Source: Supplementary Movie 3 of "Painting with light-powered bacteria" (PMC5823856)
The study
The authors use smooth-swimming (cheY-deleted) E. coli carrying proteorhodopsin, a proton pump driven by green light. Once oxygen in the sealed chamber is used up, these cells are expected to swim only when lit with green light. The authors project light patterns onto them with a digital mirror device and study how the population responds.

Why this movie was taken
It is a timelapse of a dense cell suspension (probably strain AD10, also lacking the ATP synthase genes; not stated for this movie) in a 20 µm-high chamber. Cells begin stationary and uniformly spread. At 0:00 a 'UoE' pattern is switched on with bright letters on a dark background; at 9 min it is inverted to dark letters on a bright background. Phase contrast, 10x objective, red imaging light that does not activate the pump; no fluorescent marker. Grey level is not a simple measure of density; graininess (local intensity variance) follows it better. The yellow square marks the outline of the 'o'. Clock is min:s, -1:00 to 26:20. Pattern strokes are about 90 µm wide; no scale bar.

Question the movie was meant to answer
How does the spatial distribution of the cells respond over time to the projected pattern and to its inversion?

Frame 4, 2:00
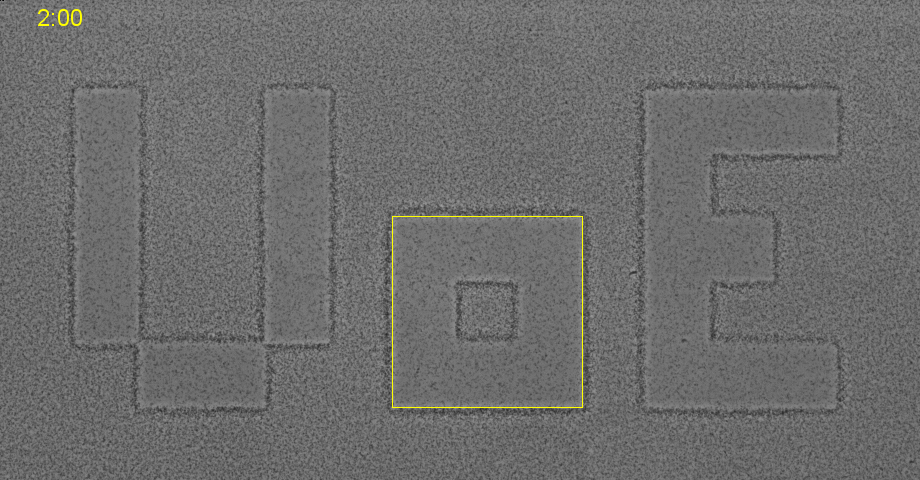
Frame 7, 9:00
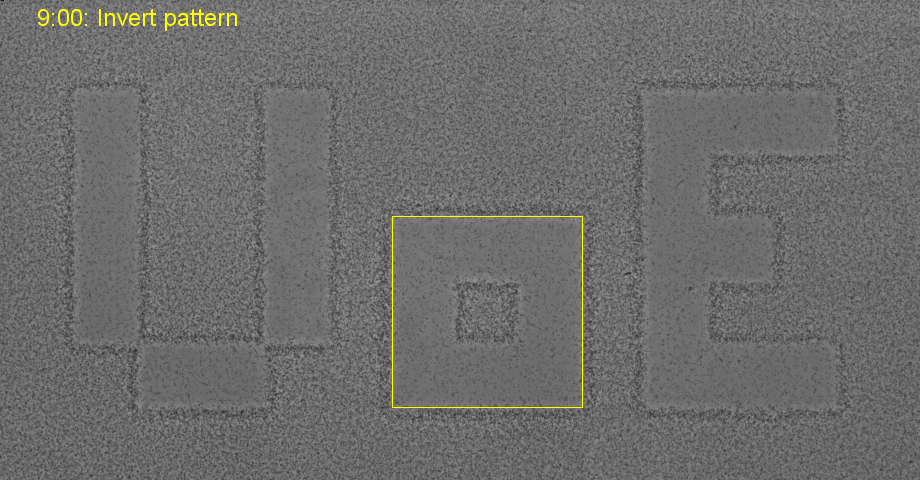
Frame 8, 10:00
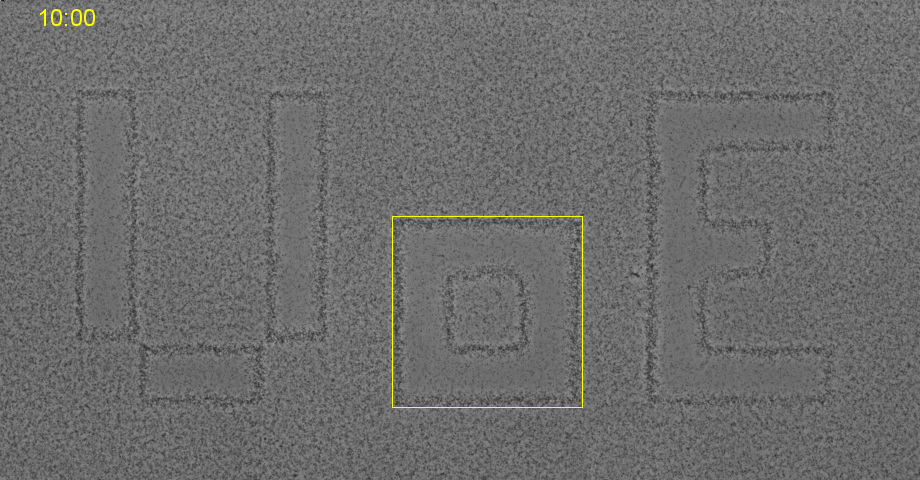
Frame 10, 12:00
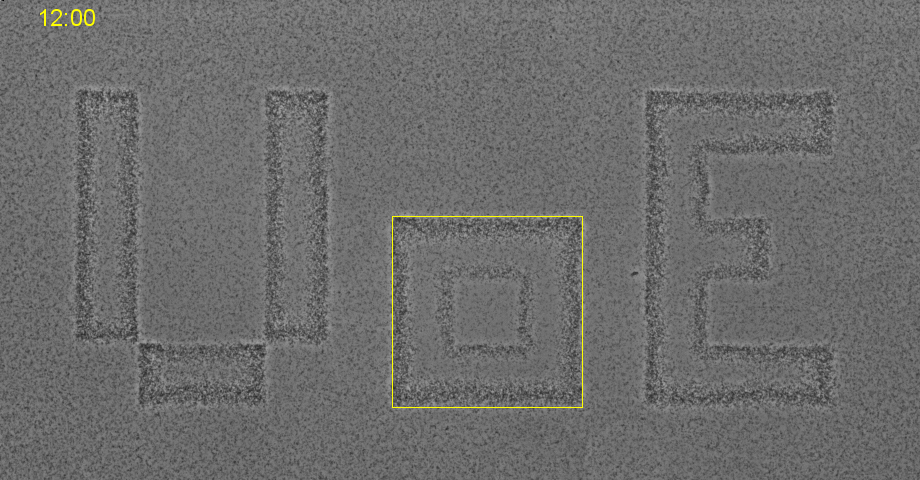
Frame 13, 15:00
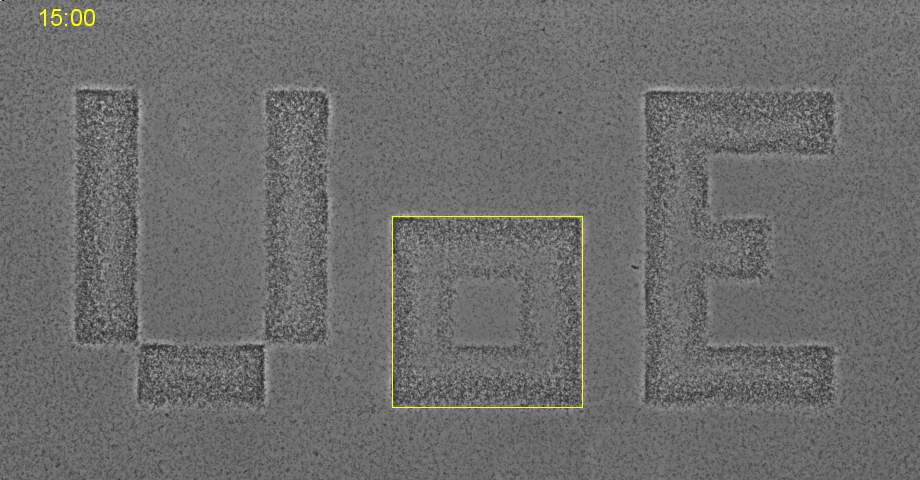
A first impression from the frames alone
Rims barely broaden in the first phase but thicken quickly in the second. Seen: the rims outside the lit letters stay thin from 2:00 to 8:00, whereas the rims inside the dark letters roughly double in depth from 10:00 to 12:00 and then merge. Stopping should be the same in both phases, so a fixed stopping distance cannot explain both. Inference: penetration may scale with continuing influx, because the lit letters held a small stock that ran out while the open field is large. Alternatively, the first dark side was already crowded and resisted entry, while the emptied letters did not.

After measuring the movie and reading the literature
Bacterial rims widen fast only while fed
In one light-pattern experiment, bacteria that stopped at a light-dark edge formed a rim that widened quickly beside a large lit area still sending swimmers, but slowly beside a small lit area that had run empty.

What cannot be tested comes first: this is one sample, source size and starting density were not varied independently, and late swimming speed was not recorded. The other movies cover only the first 40 s of the same experiment or lack matched phases.

Cells swim out of lit areas and stop in the dark, so each light-dark edge collects a rim. The first reader saw thin, static rims before inversion and thickening rims after. The difference in rate is real at 12 of 12 edges facing the open field. But the early rims are not static: they widen at 16 of 16 edges, from about 10 to 21 um between 1 and 9 min, while U rims gain no material after 2 min and their peaks fade. After inversion rims go from 17 to 29-31 um in two minutes and to 35-37 um in three, gaining material throughout.

The 'o' supplies the control the reader suggested. Inner and outer rims grow into the same emptied stroke. Fed by the open field, the outer rim averages 37 um at 13:00; fed by a 91 um square that empties, the inner stays near 21 um. Excess at 21-29 um depth is higher outside at 4 of 4 sides from 11:00 to 13:00; half-depth agrees in 4, 3 and 4 of 4, two of the last narrowly. The paper's wide strip, a full dark side with a large source, also broadens. So initial crowding is not needed for slow growth, nor does it prevent broadening; it may still alter rates.

The premise that stopping is equal fails. Stopping distance is speed times stopping time, and cells from 90 um squares reach under half the speed of those from 540 um squares. A large source thus gives more and faster cells, which this movie cannot separate. Unfed phase 1 rims fit a 5-6 um deposit with about 0.2 um2/s diffusion, close to the authors' expected passive value. That model under-predicts fed rims, so influx with fixed stopping is not enough. Deeper stopping, saturated variance (calibrated only to OD 5.6) or stirring could fill the gap. Against a clean source rule, the inner rim also spreads faster than passive diffusion, and its left side reached 28 um at 12:00.

The paper already states reservoir filling and broadening with conserved mass, leaving quantities open. It does not compare phases or mention the slow inner rim. What remains new is a small internal control for a known process.

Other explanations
1) Crowded dark side resisted entry in phase 1. Against: emptied target with small source also slows; full strip with large source broadens (Figs 2i, 3d). Not excluded as a secondary effect on rate. As main cause about 8%.
2) Later arrivals are faster, so stop deeper (l_stop = v tau_off). For: from rest, mean speed peaks below about 2 um/s in 90 um squares but about 4.5 um/s in 540 um squares (Supp Fig 2b inset; Fig 3c), so the premise of equal stopping is wrong. Against as sole cause: from 11:00 to 13:00 growth sits at 20-36 um with almost none near the edge. Not separable from influx here; contributor, about 50%.
3) Variance saturates in dense rims and hides near-edge cells. For: calibration stops at OD 5.6 (Supp Fig 5); 'o' outer near-edge variance stays 2.3-2.6 n0 from 11:00 to 26:20; tripled influx clipped at 2.4 n0 with l = 12 um gives 26, 32, 35, 37 um, near the later depths but too deep at 10:00 (17 measured). Against: U near-edge variance rises 2.4 -> 3.3 n0. Can distort widths; less able to reverse the inner/outer order at 21-29 um, where most values are below the plateau.
4) Elapsed time alone: against, paired inner and outer rims differ at equal times.
5) Filtering, drift, focus: against, the contrast holds for three filters and opposite edges.

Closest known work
PMC5823856 (source, opened): nearest. Same: reservoir filling, broadening peaks, mass conservation, speed-dependent stopping. Left as new: only the in-pattern comparison of small- and large-source rims, and the two-phase rates. PMC6092124 (opened, passages): light-shaped density with slow-response blur; says steric/hydrodynamic interactions hinder penetration of packed regions; steady state, no rim growth. PMC6534614 (opened, passages): same strain at a graded light step, density times speed; no dark-rim kinetics. PMC9117307, PMC10344923, PMC11509676: abstracts in search only, not opened.

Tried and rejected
Fixed stopping length plus phase 1 diffusion driven by measured influx: under-predicts fed rims. Local far baseline in phase 2: fails once rims merge, replaced by fixed baselines. Yellow outline masked within 4 px of the 'o' outer edge; half-depths capped at 42 um. Half-depth is noisy for single 'o' sides (e.g. right outer 29 -> 22 um from 12:00 to 13:00), so excess at fixed depth was added. Phase 1 inner versus outer 'o' at 8 min shows no consistent order (2 of 4).

